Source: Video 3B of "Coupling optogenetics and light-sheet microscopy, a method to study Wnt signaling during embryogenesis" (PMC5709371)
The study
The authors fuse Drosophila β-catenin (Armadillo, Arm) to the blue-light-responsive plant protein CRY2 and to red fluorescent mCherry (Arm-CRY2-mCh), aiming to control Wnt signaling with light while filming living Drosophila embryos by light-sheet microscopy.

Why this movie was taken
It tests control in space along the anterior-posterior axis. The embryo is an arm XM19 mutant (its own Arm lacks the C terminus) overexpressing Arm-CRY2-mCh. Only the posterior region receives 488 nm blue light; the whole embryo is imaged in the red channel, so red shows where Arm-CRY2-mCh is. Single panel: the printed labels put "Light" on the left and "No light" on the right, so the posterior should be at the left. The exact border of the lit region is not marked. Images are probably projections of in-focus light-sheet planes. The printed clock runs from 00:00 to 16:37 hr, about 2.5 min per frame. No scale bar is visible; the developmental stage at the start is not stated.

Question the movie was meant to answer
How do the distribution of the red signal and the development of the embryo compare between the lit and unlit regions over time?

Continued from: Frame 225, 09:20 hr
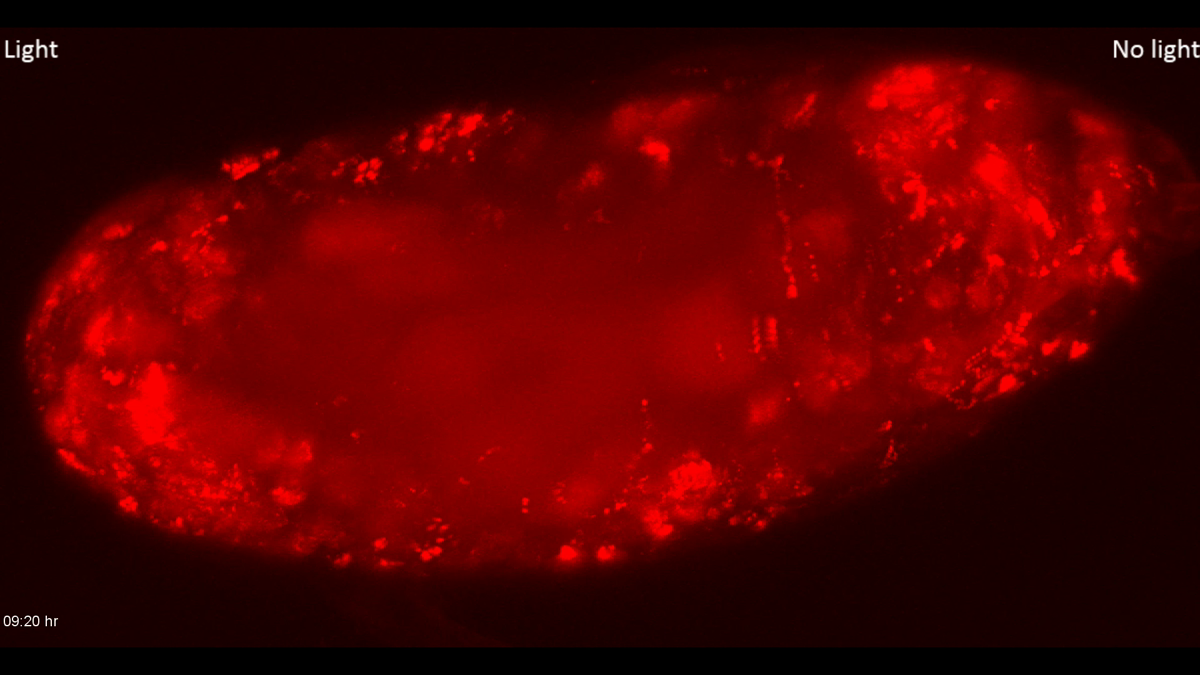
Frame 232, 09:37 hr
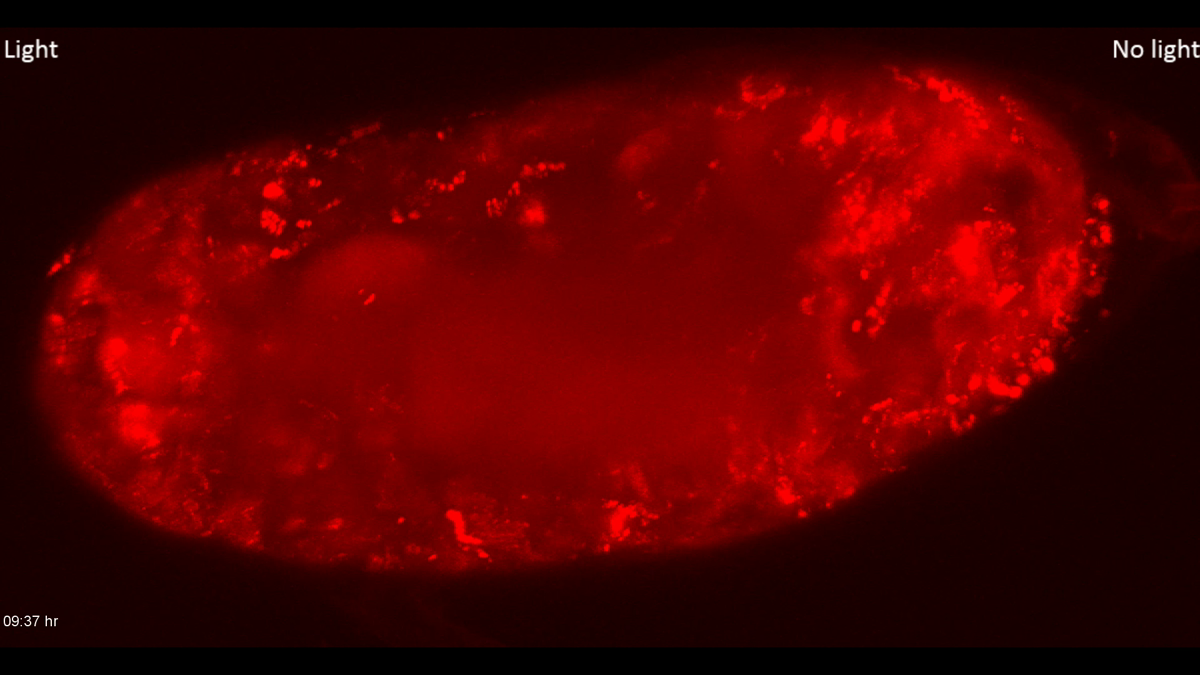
The embryo shortens as a whole by 09:37, probably in a stronger bout of muscle contraction. The head front draws back around 09:30, returns forward at 09:32, then retreats further at 09:35 and 09:37, when the posterior end is also slightly inward. The earlier rebound argues for contraction rather than permanent shrinkage, though the last retreat has yet to reverse.

The retreat exposes rounded Arm-CRY2-mCh-rich bodies lying just beyond the smooth head margin, with a few beyond the posterior margin too. Some are therefore probably dead cells or debris shed into the space under the vitelline envelope, where embryo movement could push them around. That weakens my macrophage reading for these peripheral bodies, although projection of head positions captured at different depths could mimic it.

The yolk-like interior keeps its rounded posterior-dorsal lobe, more sharply outlined by 09:37 and probably gut. Peripheral debris occurs at lit and unlit ends, so it reports neither CRY2 clustering nor local Wnt inhibition.

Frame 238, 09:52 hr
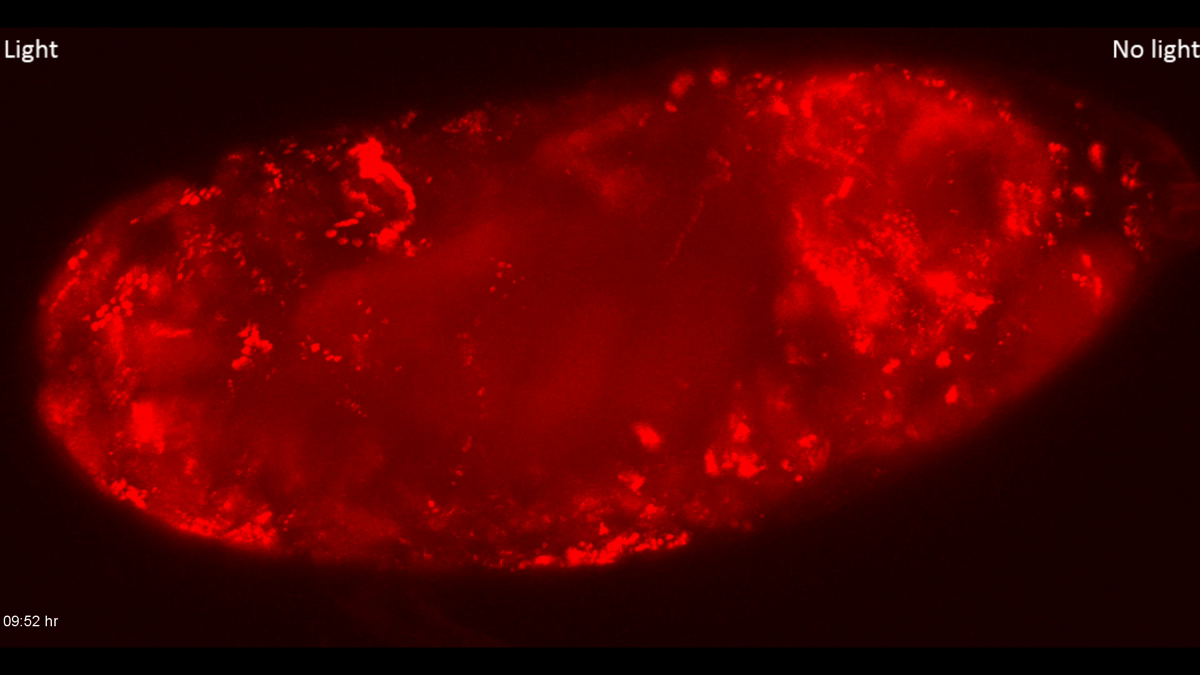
The embryo partly reverses its last shortening, but only the ventral side of the head comes forward again. From 09:47 a smooth, weakly labelled ventral lobe projects beyond the rounded dorsal head. It persists through 09:52, when the furrow between them is deep. Pressure from trunk muscle contraction could be pushing this tissue out, or a roll may have brought it into profile. Its return suggests that the smoother head outline at 06:02 did not show that involution was complete; a defect is possible, but would lie in the unlit region.

The row of bodies along the ventral head margin breaks up from about 09:40, and bodies lie scattered ahead of the dorsal head by 09:52. This supports loose debris under the vitelline envelope.

Muscle activity evidently continues: hooked strings of bodies appear near the head at 09:42 and in the posterior back at 09:52, probably motion-smeared. The yolk-like posterior lobe changes outline from frame to frame, so gut remodelling cannot be inferred. Neither string is evidence of light-driven Arm-CRY2-mCh clustering.

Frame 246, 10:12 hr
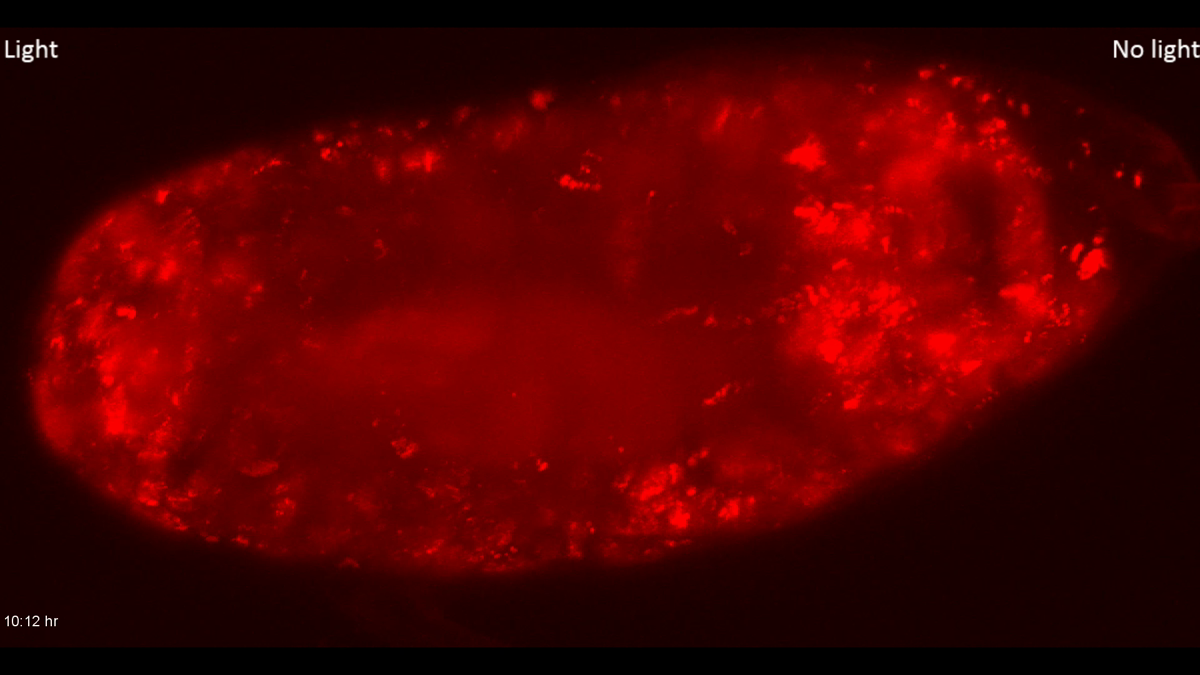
The embryo rolls again, but its head keeps a recognisable architecture through the movement. A dark curved gap behind the front rim and a bright patch at the base of that rim persist from 09:55 to 10:12; the gap could be a fold or cavity left by incomplete head involution. The ventral lobe and its furrow also last through 10:10, so a brief pressure pulse from muscle contraction now explains them less well than a standing structure whose profile changes as the embryo rolls.

Between 10:10 and 10:12, the head clusters and yolk-like interior shift ventrally together and the lobe becomes less distinct, as a roll predicts. The posterior back indents at 09:55 and 10:05 but is smooth by 10:12, another reversible contraction or roll.

Bodies ahead of the head rearrange between frames while the head landmarks persist, supporting loose debris. The hooked posterior string is gone by 09:55, favouring motion smear over a stable light-induced Arm-CRY2-mCh cluster.

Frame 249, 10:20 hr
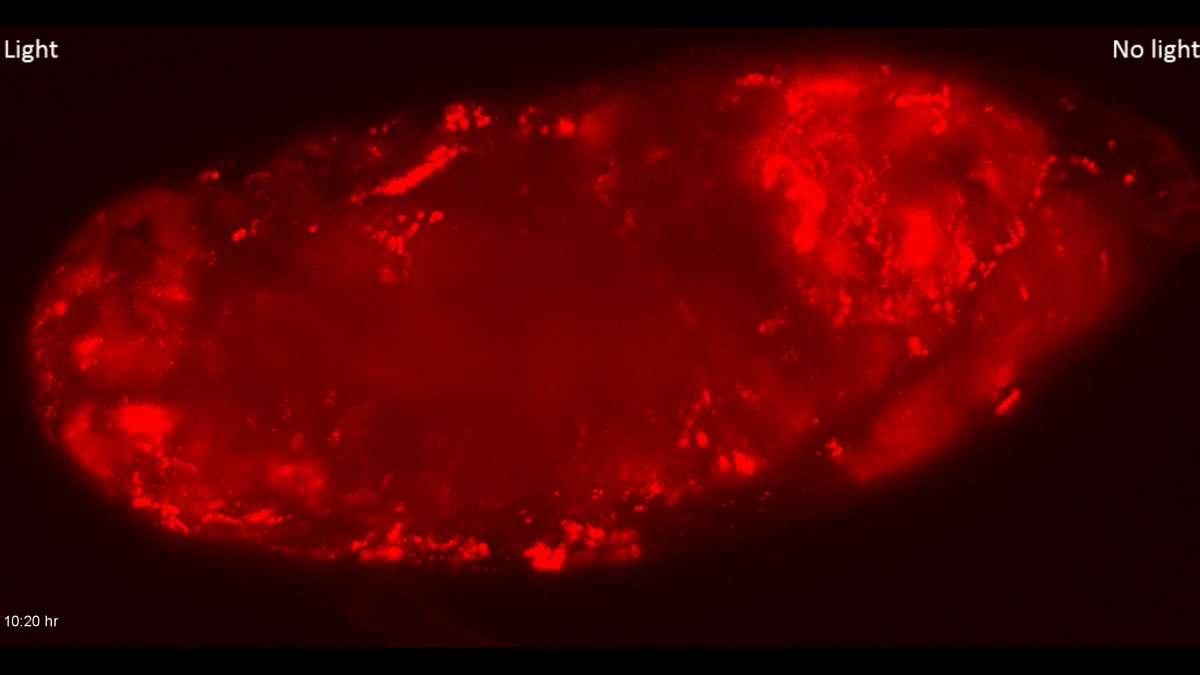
The embryo rolls or contracts strongly again, and the ventral head lobe that had faded at 10:12 returns as a distinct structure. The head still looks broad at 10:15. By 10:17 a dark cleft is opening on its ventral side, and by 10:20 the Arm-CRY2-mCh-rich head tissue is a compact, rounded dorsal mass, separated by a long oblique furrow from a smooth, weakly labelled lobe. The lobe's return supports a standing structure, possibly head tissue that failed to involute, though contraction may help deepen the furrow. The dark gap behind the front rim is only faintly visible at 10:20, blurred by motion-smeared bodies around it.

A transverse chain of bodies behind the head at 10:15 is gone by 10:17, and an elongated streak appears in the posterior back at 10:20; both are probably motion-smeared bodies or shifted debris. The posterior back and anterior ventral trunk also draw inward at 10:20, leaving bodies beyond the tissue edge. Lit and unlit ends again move together, so local Wnt inhibition remains untested.

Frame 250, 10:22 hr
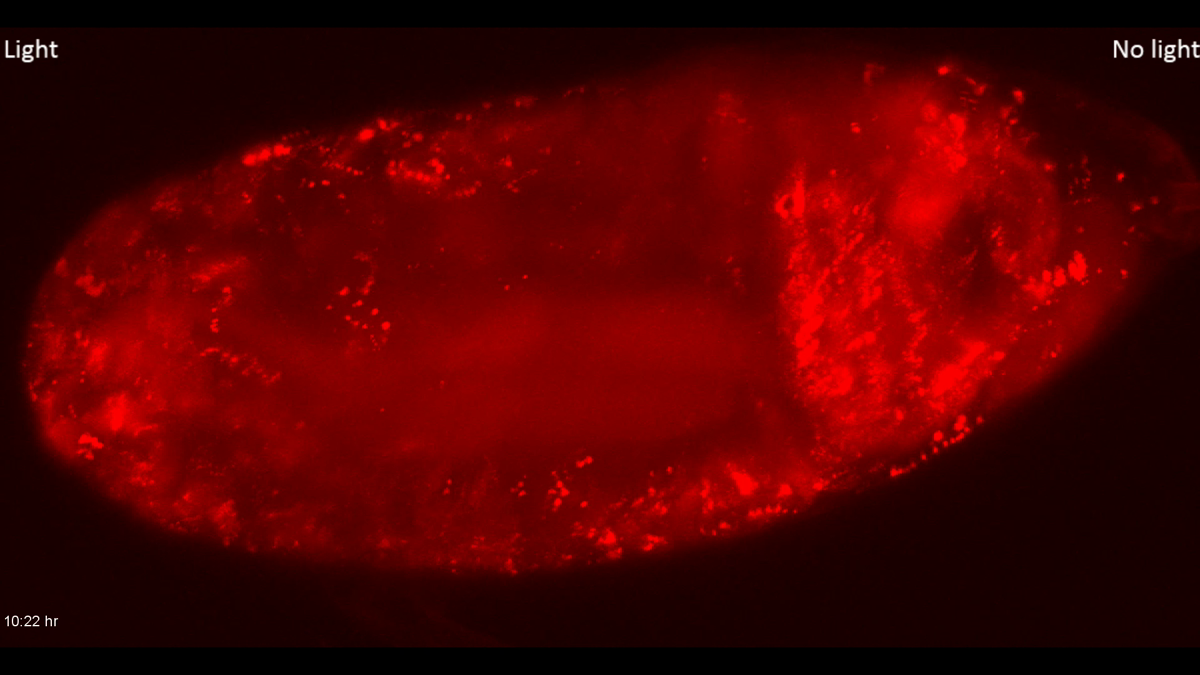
The embryo swings back from its last roll or contraction within one 2.5-minute frame interval. The Arm-CRY2-mCh-rich head tissue, a compact dorsal mass at 10:20, now spreads to the ventral side and meets the yolk-like trunk interior along an almost straight transverse border. Obliquely drawn rows of bodies in the head probably record tissue moving during acquisition. The posterior back and anterior ventral trunk fill out again, and the posterior dorsal streak gives way to separate bodies, so neither the indentations nor the streak was lasting.

The ventral furrow closes and the lobe merges into the head outline, while the dark gap behind the front rim is clear again: it is probably a real fold or cavity, seen best in some orientations. The lobe's quick disappearance leaves a standing structure and transient, contraction-driven bulging both possible, so failed head involution remains unproven. Coarse bodies persist at lit and unlit ends, without light-restricted clustering.

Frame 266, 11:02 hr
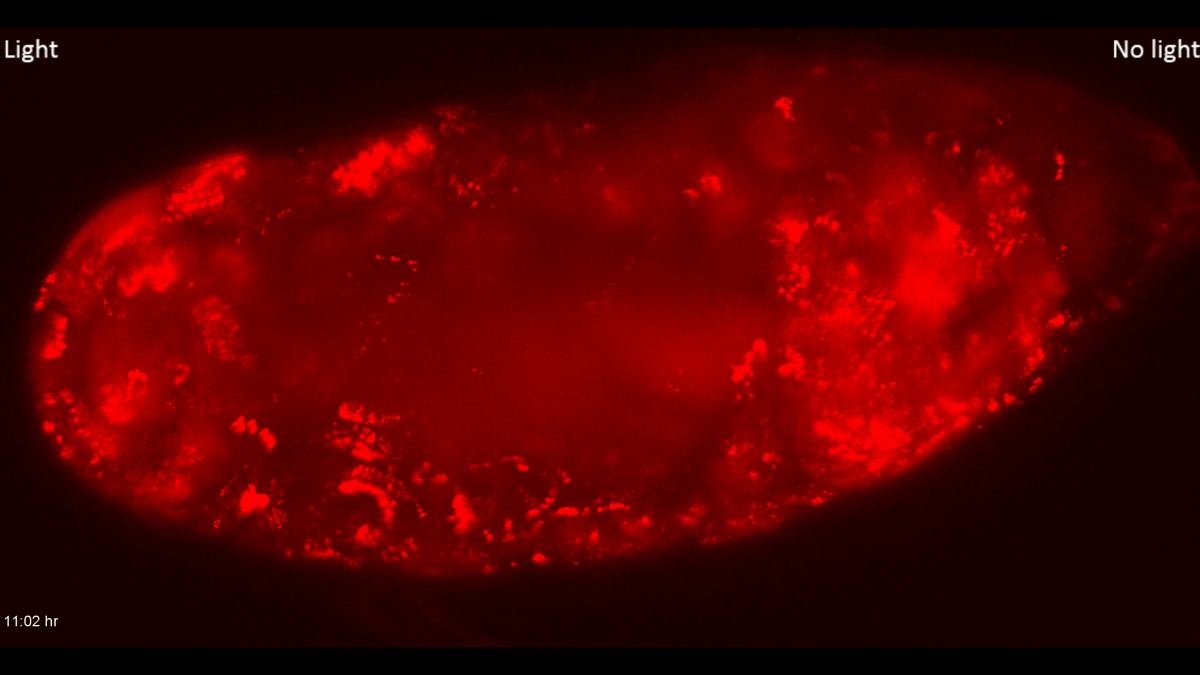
The embryo keeps swinging between two recurring postures, most simply by muscle-driven rolling inside its envelope. When the Arm-CRY2-mCh-rich head tissue lies dorsally, from 10:30 to 10:42 and again at 10:55, the smooth ventral lobe stands out behind a furrow. When that tissue spreads ventrally, at 10:50 and 11:02, the lobe merges into the head outline. Such repeated return favours a standing structure seen in changing profile over a fresh bulge at each contraction, though contraction may deepen the furrow. At 10:57 and 11:00 the smooth material also reaches in front of the head, and at 11:00 it forms one long mass with the ventral lobe. The dark gap looks like a rounded cavity enclosed by the front rim at 10:42 and 10:55, so a real internal space is likely; whether involution failed remains unresolved.

By 11:02 the roll seems to go further: the cavity is largely hidden, and an oval outline, possibly hindgut, shows near the posterior pole. Coarse clumps also appear along the lit posterior back and ventral trunk. They were not there at 11:00, so arriving within one 2.5-minute interval alongside this roll they are more likely debris or cells brought into view than new CRY2 clusters.

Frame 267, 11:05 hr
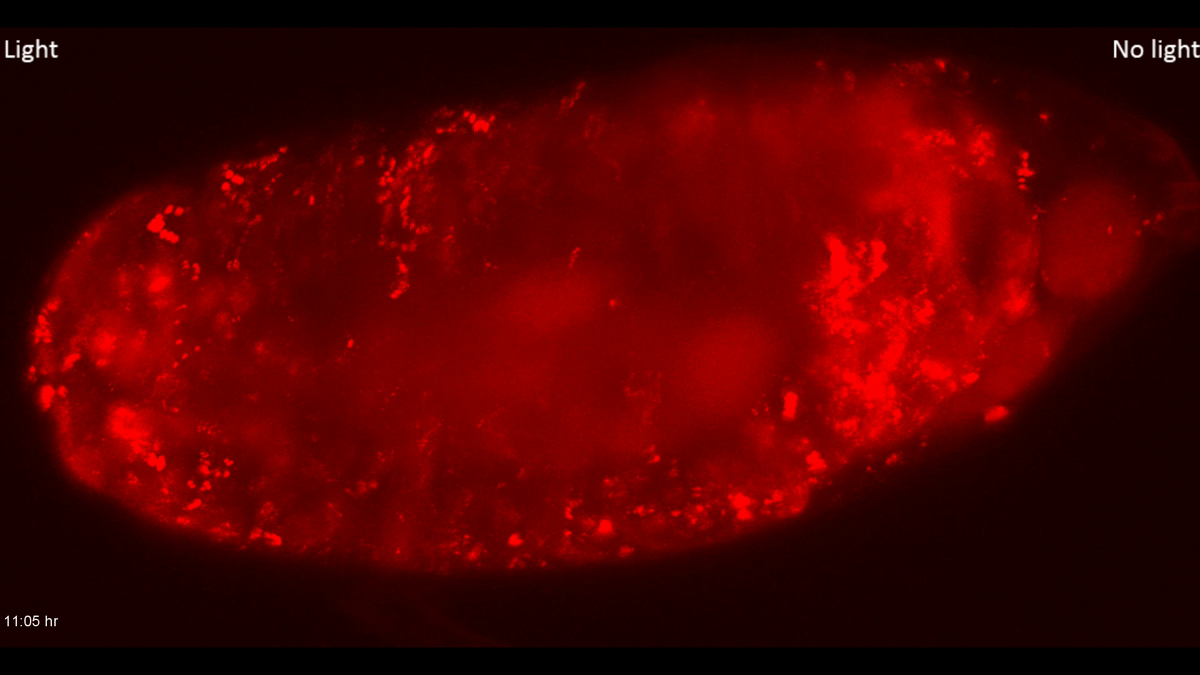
The embryo rolls or contracts back within one frame interval, uncovering a smooth, rounded body ahead of the head, inside the envelope. Only a faint haze lay there at 11:02, but smooth material had filled the same place at 11:00, so the body left view or focus and was not newly formed. Its even, weak signal and lack of puncta match the ventral lobe, which also reappears behind a furrow and was joined to it at 11:00. It could be head tissue left outside by incomplete involution, or extruded yolk or cytoplasm; its connection to the head is unresolved.

The dark cavity returns behind the front rim, supporting a real internal space. Arm-CRY2-mCh-rich head clusters now form jagged, partly comb-like patches at the trunk border, probably smeared by motion.

In the lit posterior, the coarse dorsal and ventral clumps and the oval outline disappear, leaving smaller bodies and strings. This rapid loss supports changing view or displaced debris over lasting light-induced clusters. Two diffuse swellings in the yolk-like interior may be gut lobes, without a resolved constriction.

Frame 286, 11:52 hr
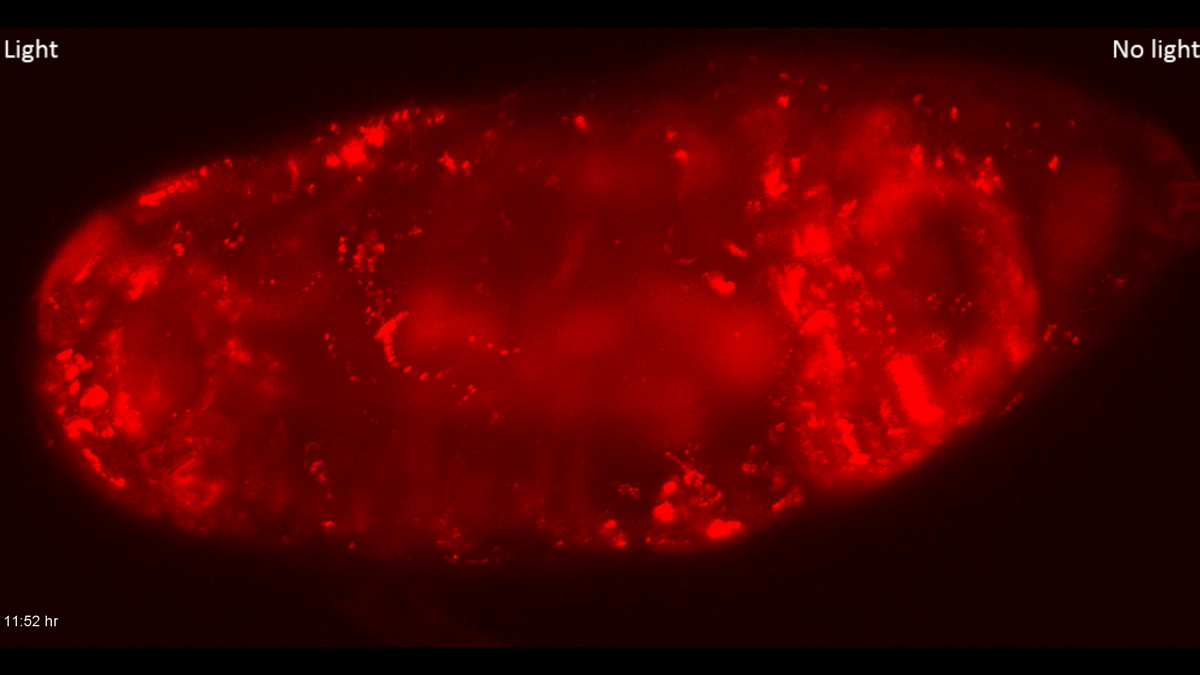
The embryo keeps alternating between postures, and this bout probably explains the smooth body ahead of the head. At 11:30 and 11:45 that body and the weakly labelled ventral lobe form one elongated structure wrapped around the ventral side of the head, as at 11:00; at 11:40 a notch divides them. They are therefore probably parts of one mass. Head tissue left outside or extruded yolk both still fit. It fades at 11:20 and again at 11:52, more likely by leaving focus than by breaking down, while the dark head cavity persists throughout.

By 11:52 the Arm-CRY2-mCh-rich head tissue again spreads ventrally as the posterior oval outline, probably hindgut, and clumps along the lit back return. This repeats the 11:02 view and favours rolling over new CRY2 clusters.

The yolk-like interior shifts from a broad arched mass at 11:30 to about three swellings in a row, with a hooked string of bodies around the rear one. Midgut chambers are plausible, but the outlines change too quickly to establish true constrictions, or normal Wnt-dependent gut patterning.

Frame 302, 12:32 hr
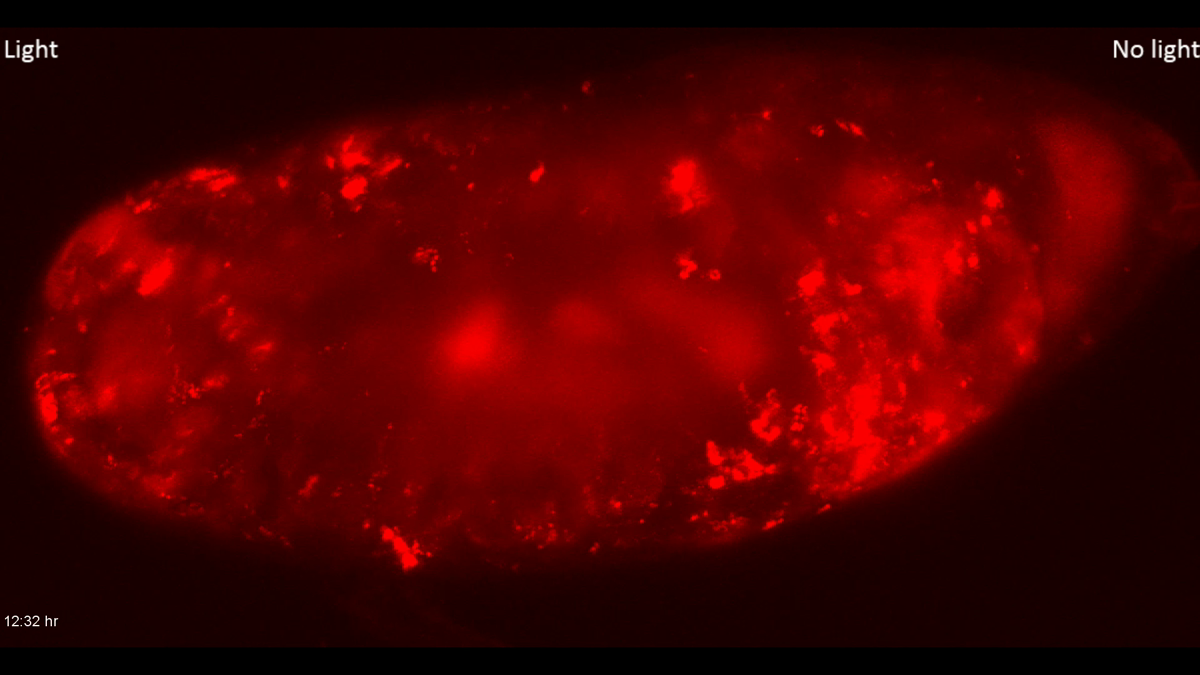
The embryo's gut now seems to move partly on its own, beyond what whole-body rolling explains. The head keeps broadly one posture, its Arm-CRY2-mCh-rich tissue meeting the trunk at a nearly fixed border, while the yolk-like interior goes from an arched mass at 12:00 to two bright ends at 12:05, an oblique front lobe by 12:12 to 12:20, and a compact rear focus at 12:32. Visceral muscle squeezing yolk along the midgut would fit, though local body-wall contraction or a focus change could contribute; true constrictions remain unproven.

The smooth body ahead of the head returns by 12:00 and persists, a long crescent at 12:05 and 12:25 but mainly dorsal at 12:32. Because it shows while head tissue lies ventrally, I tied its visibility too closely to the two postures.

Coarse bodies keep regrouping: one dorsal clump in the anterior trunk enlarges from 12:12 to 12:32, and another appears at the posterior ventral edge by 12:32. Clumping debris or phagocytes could explain both, and the enlarging one lies toward the unlit end, so neither indicates light-restricted CRY2 clustering.

